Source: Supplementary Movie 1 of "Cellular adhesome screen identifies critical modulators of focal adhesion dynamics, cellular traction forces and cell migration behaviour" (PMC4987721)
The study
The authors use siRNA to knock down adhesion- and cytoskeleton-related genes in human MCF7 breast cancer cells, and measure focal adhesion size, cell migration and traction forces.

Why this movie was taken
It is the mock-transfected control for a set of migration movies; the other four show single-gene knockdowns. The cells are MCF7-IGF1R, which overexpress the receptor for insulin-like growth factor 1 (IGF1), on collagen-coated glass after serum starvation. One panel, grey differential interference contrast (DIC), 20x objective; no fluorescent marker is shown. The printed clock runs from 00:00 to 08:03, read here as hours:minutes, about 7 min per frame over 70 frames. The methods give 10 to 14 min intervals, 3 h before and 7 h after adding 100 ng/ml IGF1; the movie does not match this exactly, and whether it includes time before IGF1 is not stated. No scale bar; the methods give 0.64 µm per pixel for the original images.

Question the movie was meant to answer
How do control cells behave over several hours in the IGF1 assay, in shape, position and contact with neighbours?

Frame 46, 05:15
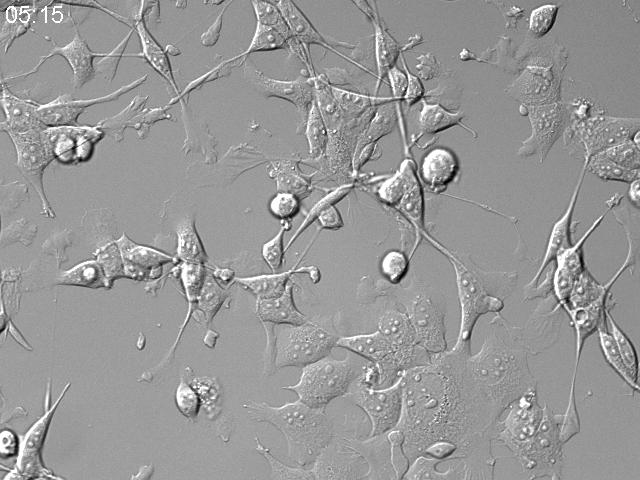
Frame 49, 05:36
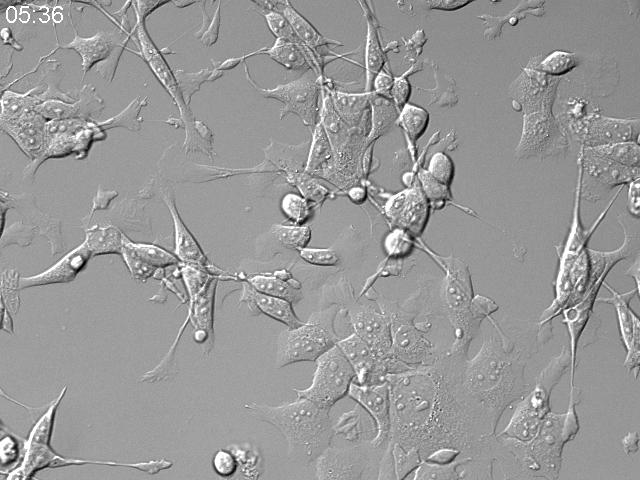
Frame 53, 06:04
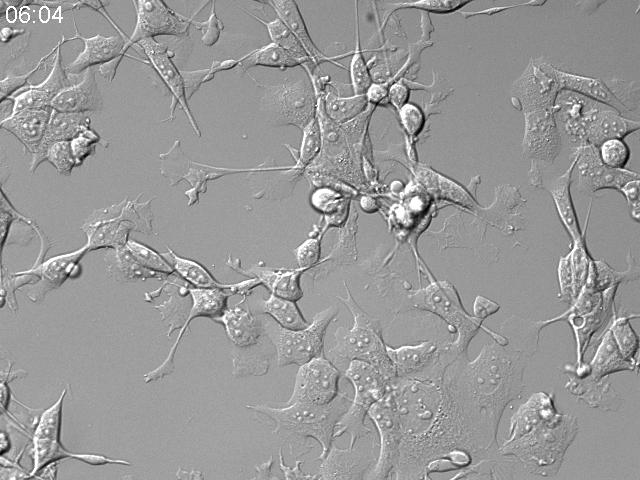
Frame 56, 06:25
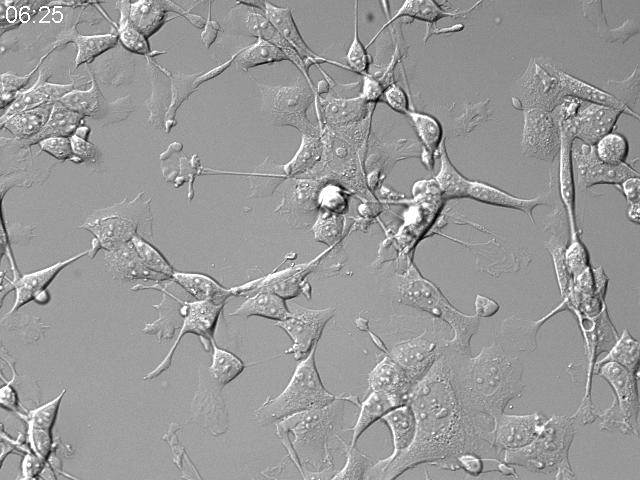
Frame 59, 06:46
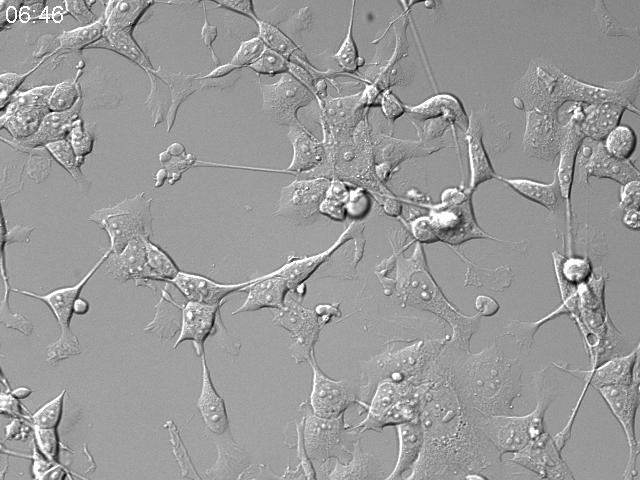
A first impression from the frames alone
A long-lived refractile body alternates between lobed, paired and single forms: possible cell-in-cell event or failed cytokinesis. Seen: the cell is spherical by 05:15, lobed at 06:11–06:25, a smooth sphere pressed against granular lobes at 06:39–06:46, and a sphere flanked by a crescent-like body at 07:21. It shows two bright bodies at 07:35 and one compact mass at 08:03. Other rounded cells resolved into re-spreading daughters, but this one did not in nearly 3 h. Known: MCF7 cells form entotic cell-in-cell structures, particularly when matrix grip is weak and contractility is high, which resembles this scene. Inference: engulfment of one rounded neighbour, regression of cytokinesis, or slow blebbing death could each give this sequence.

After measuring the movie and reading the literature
Probably a dividing cell jostled by two neighbours
A round, bright breast-cancer cell that seemed to change between lobed, paired and single shapes is best read as one cell preparing to divide while two crawling neighbours slid across it, although its final split into two is probable and not proven.

The first reader saw one refractile body pass through lobed, paired and single forms for nearly three hours and suggested engulfment, failed cytokinesis or slow death. At full resolution the forms are there, but most do not belong to one cell. This is one event in one movie, and with no nuclear channel, mitosis cannot be tested directly.

The body starts as an attached, polarised cell that becomes a sphere between frames 45 and 46, as cells entering mitosis do. Its fitted diameter stays about 23 px to frame 56. During frames 47-52 two other spread cells, with visible nucleoli, crawl up from below; one slides across the sphere at 53-56 and the second follows. The 'lobes' of 06:11-06:46 are best read as these cells lying over and beside it. By 63-66 both have re-spread and moved apart, leaving the sphere outside either. The first crawler is lost in the overlap at 56-57, so its identity afterwards is inferred.

Three bodies went in and four came out. At frames 64-65 the sphere drops from 25 to 20 px, a result stable to refitting, as a second bright body becomes distinct. I read this as late division, about 130 min after rounding. Evidence against is real: no furrow is seen, the diameter ratio is 0.83 where three control divisions give about 0.7, and the two final bodies sum to more volume than controls predict. An unrelated round neighbour therefore remains possible, although none was seen to vanish nearby.

Long rounding and a lobed look are not special. Another cell here is round from frame 17, looks lobed against a neighbour at 34 and is two balls at 35. In Movie 2, one of four others opened, a cell round from about frame 42 splits at 60-61. Two other divisions were faster.

Mitosis-linked entosis is published in adherent MCF7, and entosis there gives a vacuole and crescent nucleus. Neither is seen here, whereas vacuole-enclosed bodies are visible in Movie 3. Failed cytokinesis cannot be judged in the 40 min left; two outlines remain at the end.

The paper's text, Figure 4, S3 and S4 do not show this event. Cells were Hoechst-stained and imaged by fluorescence, and light can prolong mitosis (abstract); whether it did here is untested. This is most likely an ordinary event in a crowded spot.

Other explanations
1. Rounded cell undivided or arrested, with an unrelated rounded neighbour beside it: 0.20. For: size mismatch; the overlap at 56-57 could hide an arrival. Against: no local cell was seen to disappear.
2. Failed cytokinesis: 0.05. For: the pair closes up at 68-70. Against: two outlines persist to frame 70; only about 40 min follow the apparent split, too short to judge.
3. Cell-in-cell event: 0.05. For: MCF7 does this, sometimes through mitosis. Against: no stable enclosing rim or gap and no crescent nucleus; both putative hosts move away and leave the sphere outside. Bodies that look enclosed in rimmed vacuoles carried with their host are visible in Movie 3 with the same type of imaging. DIC in one plane cannot rule out brief partial enclosure.
4. Slow blebbing death: 0.04. Against: smooth rim, no fragmentation. Final fate lies beyond the movie.

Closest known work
Nearest opened: PMC5505699 (passages): adherent MCF7 cells undergo mitosis-linked entosis under basal conditions, by time-lapse. Same parent line and same start (a mitotic cell against an adherent neighbour); internalisation occurs there and is not seen here.
PMC5624876 (opened, passages): entosis in attached MCF7, 1.5-2% of cells, vacuole and crescent nucleus, stages of about 1, 7, 3, 3 and more than 24 h. Those hallmarks are not seen here.
PMC10620154 (not opened, abstract): strong illumination prolongs mitosis. A possible, untested reason for the long rounding.
PMC7614879 (not opened, abstract): oncogenic Ras alters rounding and re-spreading.
Left as new: nothing of substance.

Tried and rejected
Bright-area and texture traces over frames 53-70 did not separate division from overlap. Volume conservation went against a simple division. Early cleavage at 57-58: disfavoured because the sphere stays 23-25 px to frame 64 where measurable, while control daughters shrink at once to about 0.7, but frame 57 cannot be fitted and the wedges at 58 leave it open. The first reader's contrast, that other rounded cells resolved quickly, holds for two divisions (split to re-spread in 3-4 frames) but not for the frame-17 cell or the Movie 2 cell, whose rounding was as long though its daughters re-spread by about frame 66.

